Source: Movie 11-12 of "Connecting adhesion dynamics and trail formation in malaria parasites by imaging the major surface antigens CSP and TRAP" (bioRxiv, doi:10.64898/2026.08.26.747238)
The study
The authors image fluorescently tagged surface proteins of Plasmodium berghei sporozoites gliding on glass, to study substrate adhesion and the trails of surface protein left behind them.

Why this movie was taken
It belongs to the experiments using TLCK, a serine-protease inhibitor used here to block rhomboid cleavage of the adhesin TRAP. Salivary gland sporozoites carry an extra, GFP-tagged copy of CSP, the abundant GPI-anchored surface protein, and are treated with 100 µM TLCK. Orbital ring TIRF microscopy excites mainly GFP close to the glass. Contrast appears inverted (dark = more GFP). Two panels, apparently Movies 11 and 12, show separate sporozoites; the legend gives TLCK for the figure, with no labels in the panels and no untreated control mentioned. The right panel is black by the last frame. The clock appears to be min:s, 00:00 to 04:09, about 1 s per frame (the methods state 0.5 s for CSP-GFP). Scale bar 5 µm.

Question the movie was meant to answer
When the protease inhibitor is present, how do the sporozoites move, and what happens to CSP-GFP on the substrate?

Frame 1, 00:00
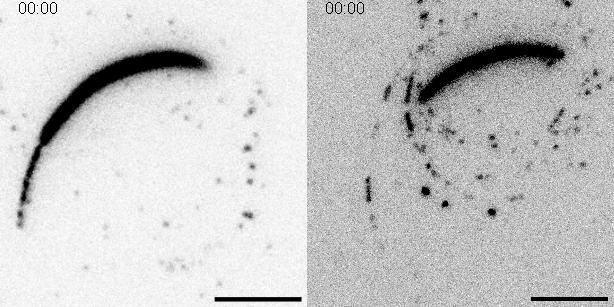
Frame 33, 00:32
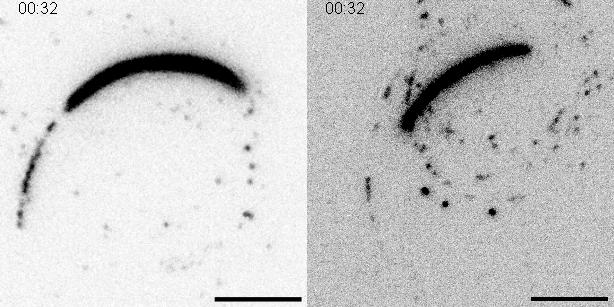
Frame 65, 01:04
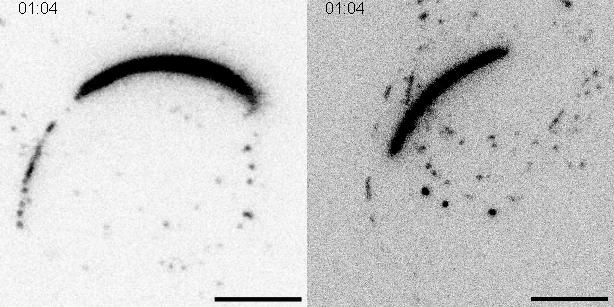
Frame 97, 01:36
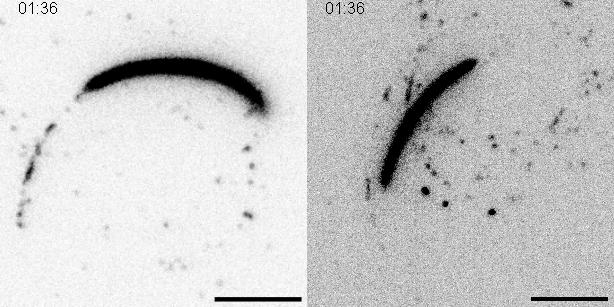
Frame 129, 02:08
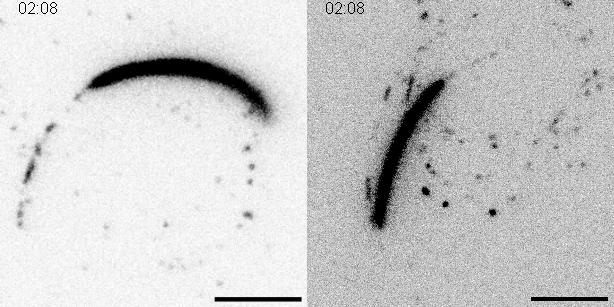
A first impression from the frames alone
The right sporozoite appears to unbend while gliding, and its path straightens away from an older dotted arc. Seen: at 00:00 the body is a clear arch. By 02:08 it is shallower, and by 02:57 most of it is nearly straight, with end-to-end distance slightly longer (by-eye estimate from the contact sheets). The leading end turns noticeably up to about 01:46, then travels almost straight from about 02:08. It moves steadily away from a dotted CSP arc that starts near its front at 00:00 and curves more tightly on the concave side. Established: sporozoites are usually treated as fixed crescents whose curvature sets the circle they glide. Inference: persistent grip at both ends with a pulling motor could stretch a flexible crescent toward straight and widen its circle. Alternatively, the crescent rolls about its long axis so that its curvature projects less onto the glass. The notes assumed constant shape and did not report this.

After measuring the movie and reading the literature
A gliding malaria parasite slowly unbends
One malaria parasite gliding slowly on glass really does straighten while both its ends keep moving, but why is not known, one of two inhibitor-treated cells and an untreated cell show it, and straightening of gliding parasites is already in print.

Sporozoites are usually described as crescents that glide in circles without changing shape, and the source paper says so. The right-hand sporozoite in this movie does change shape. A circle fitted to its midline grows from 9-10 to about 21 µm radius over 180 frames, while end-to-end distance rises 9.5% and contour length 5%. Its path straightens too, from a fitted radius of 19 to 28 µm. Bright static spots and background are stable. The observation is confirmed; only its link to the older dotted arc is weak. This is one cell, and the frame interval is uncertain, 1 s by clock and figure but 0.5 s in Methods.

What failed comes next. I first thought the front steers and the body bends section by section to follow. That predicts flattening at the front before the rear. It does not appear here: all three thirds flatten together, whereas untreated Movie 4 shows a clear 40-frame front-to-rear delay by the same test. Later midlines do lie within 0.05-0.09 µm of the body's own earlier line, and this beats a rigid copy in 6 of 10 intervals, but in the left cell the rigid copy wins 6 of 6, and a simple arc of changing radius describes this cell better.

What remains is bending of a flexible body, roughly uniform, with both ends moving. Rolling of a rigid crescent is unlikely, since it would lift the arch about a micrometre and could not lengthen the chord, though saturated pixels and the lack of 3D data leave some doubt. A fully held rear is excluded, because the rear advances in 15 of 15 ten-frame steps. Steady rear drag is not excluded and is the leading untested cause. The reader's tension idea thus survives in a weaker form; grip at both ends was never measured.

The inhibitor is not shown to matter: 1 of 2 TLCK cells straightens, the other keeps 7-8.5 µm, and 1 of 4 measured untreated cells unbends, from 9 to 18 µm, before curling the other way.

Fig 5E shows this cell's first and last frames without comment on shape, and Methods measure no shape. The nearest paper, on LIMP, reports transient straightening with longer front-to-rear distance when the rear fails to detach, also in some wild-type cells. TRAP cleavage mutants bend and flex, and wild-type sporozoites change curvature in Matrigel. What is left as new is the slow, sustained form with a moving rear, in one cell: a modest case of known flexibility.

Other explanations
1. Steady rear drag or grip stretching the crescent (the first reader's tension idea, LIMP/Münter type). About 35% as the cause of the bending; compatible with it. For: chord +9.5%, front travels slightly farther than rear (12.3 versus 11.2 µm), flattening is uniform, a trail forms behind. Against: the rear advances in 15 of 15 ten-frame steps (0.38-0.82 µm), so a pinned rear is excluded, but drag is not; grip at both ends was not measured.
2. Front-led path-following. About 15% for this cell: see failed lag test. Well supported only in Movie 4.
3. Rigid crescent rolling. About 7%. Rolling from R 10 to 21 µm needs about 60 degrees and lifts the arch by about 1.2 µm (inference), yet the body stays saturated end to end (saturation weakens this), and rolling about the chord cannot lengthen it. No 3D test possible.
4. Drift, display or segmentation. About 2%: spots blur the front third in frames 1-40, but two thresholds and the controls agree.
5. TLCK effect: not testable; 1 of 2 TLCK cells straightens, 1 of 4 untreated cells does too.

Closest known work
Nearest: PMC5438254 (passages opened). P. berghei sporozoites gliding on glass transiently lose curvature and straighten, body size unchanged and front-to-rear distance up, when the rear fails to detach; frequent in limp::gfp, and fewer than 22% of WT limp at least once in 100 s. Same: straightening with longer chord. Different: there a held rear and a transient event; here a moving rear and a sustained change, in one cell. It cites Münter 2009 (not opened).
PMC3406075 (passages opened): TRAP cleavage-site mutants circle slowly and show bending, flexing and waving; TLCK blocks TRAP cleavage and gliding. No gradual unbending described in the passages.
PMC12583564 (passages opened): dramatic curvature changes of wild-type sporozoites in Matrigel; 3D, not glass.
PMC6669926 (passages opened): sporozoites called highly flexible; curvature and circle size compared between lines, not over time.
PMC4594146 (passages opened): track curvature in skin, not body shape.
PMC12884444 (passages opened): gliding needs no shape change; traction largest at the rear.
PMC3116815 (passages opened): nothing on body curvature found.
Left as new: only the slow, sustained form with a rear that keeps moving.

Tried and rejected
Front-led path-following as the cause in this cell: failed the lag test and place-on-glass explains curvature less well than time (R2 0.72 versus 0.84; curvature at a fixed place falls from 0.114 to 0.068 per µm). The lag method works in Movie 4; in the left cell, which does not change, its lags are meaningless, and third-by-third curvature is noisy here. Threshold 120: merges spots. Halo width and centre grey as height readouts: saturated. Older-arc circle: hand-placed spots. Fits after Movie 4 frame 182 and Movie 5 frame 140: cell fading or panel black. Movie 5 and Movie 2 were not put through the rigid and lag tests.

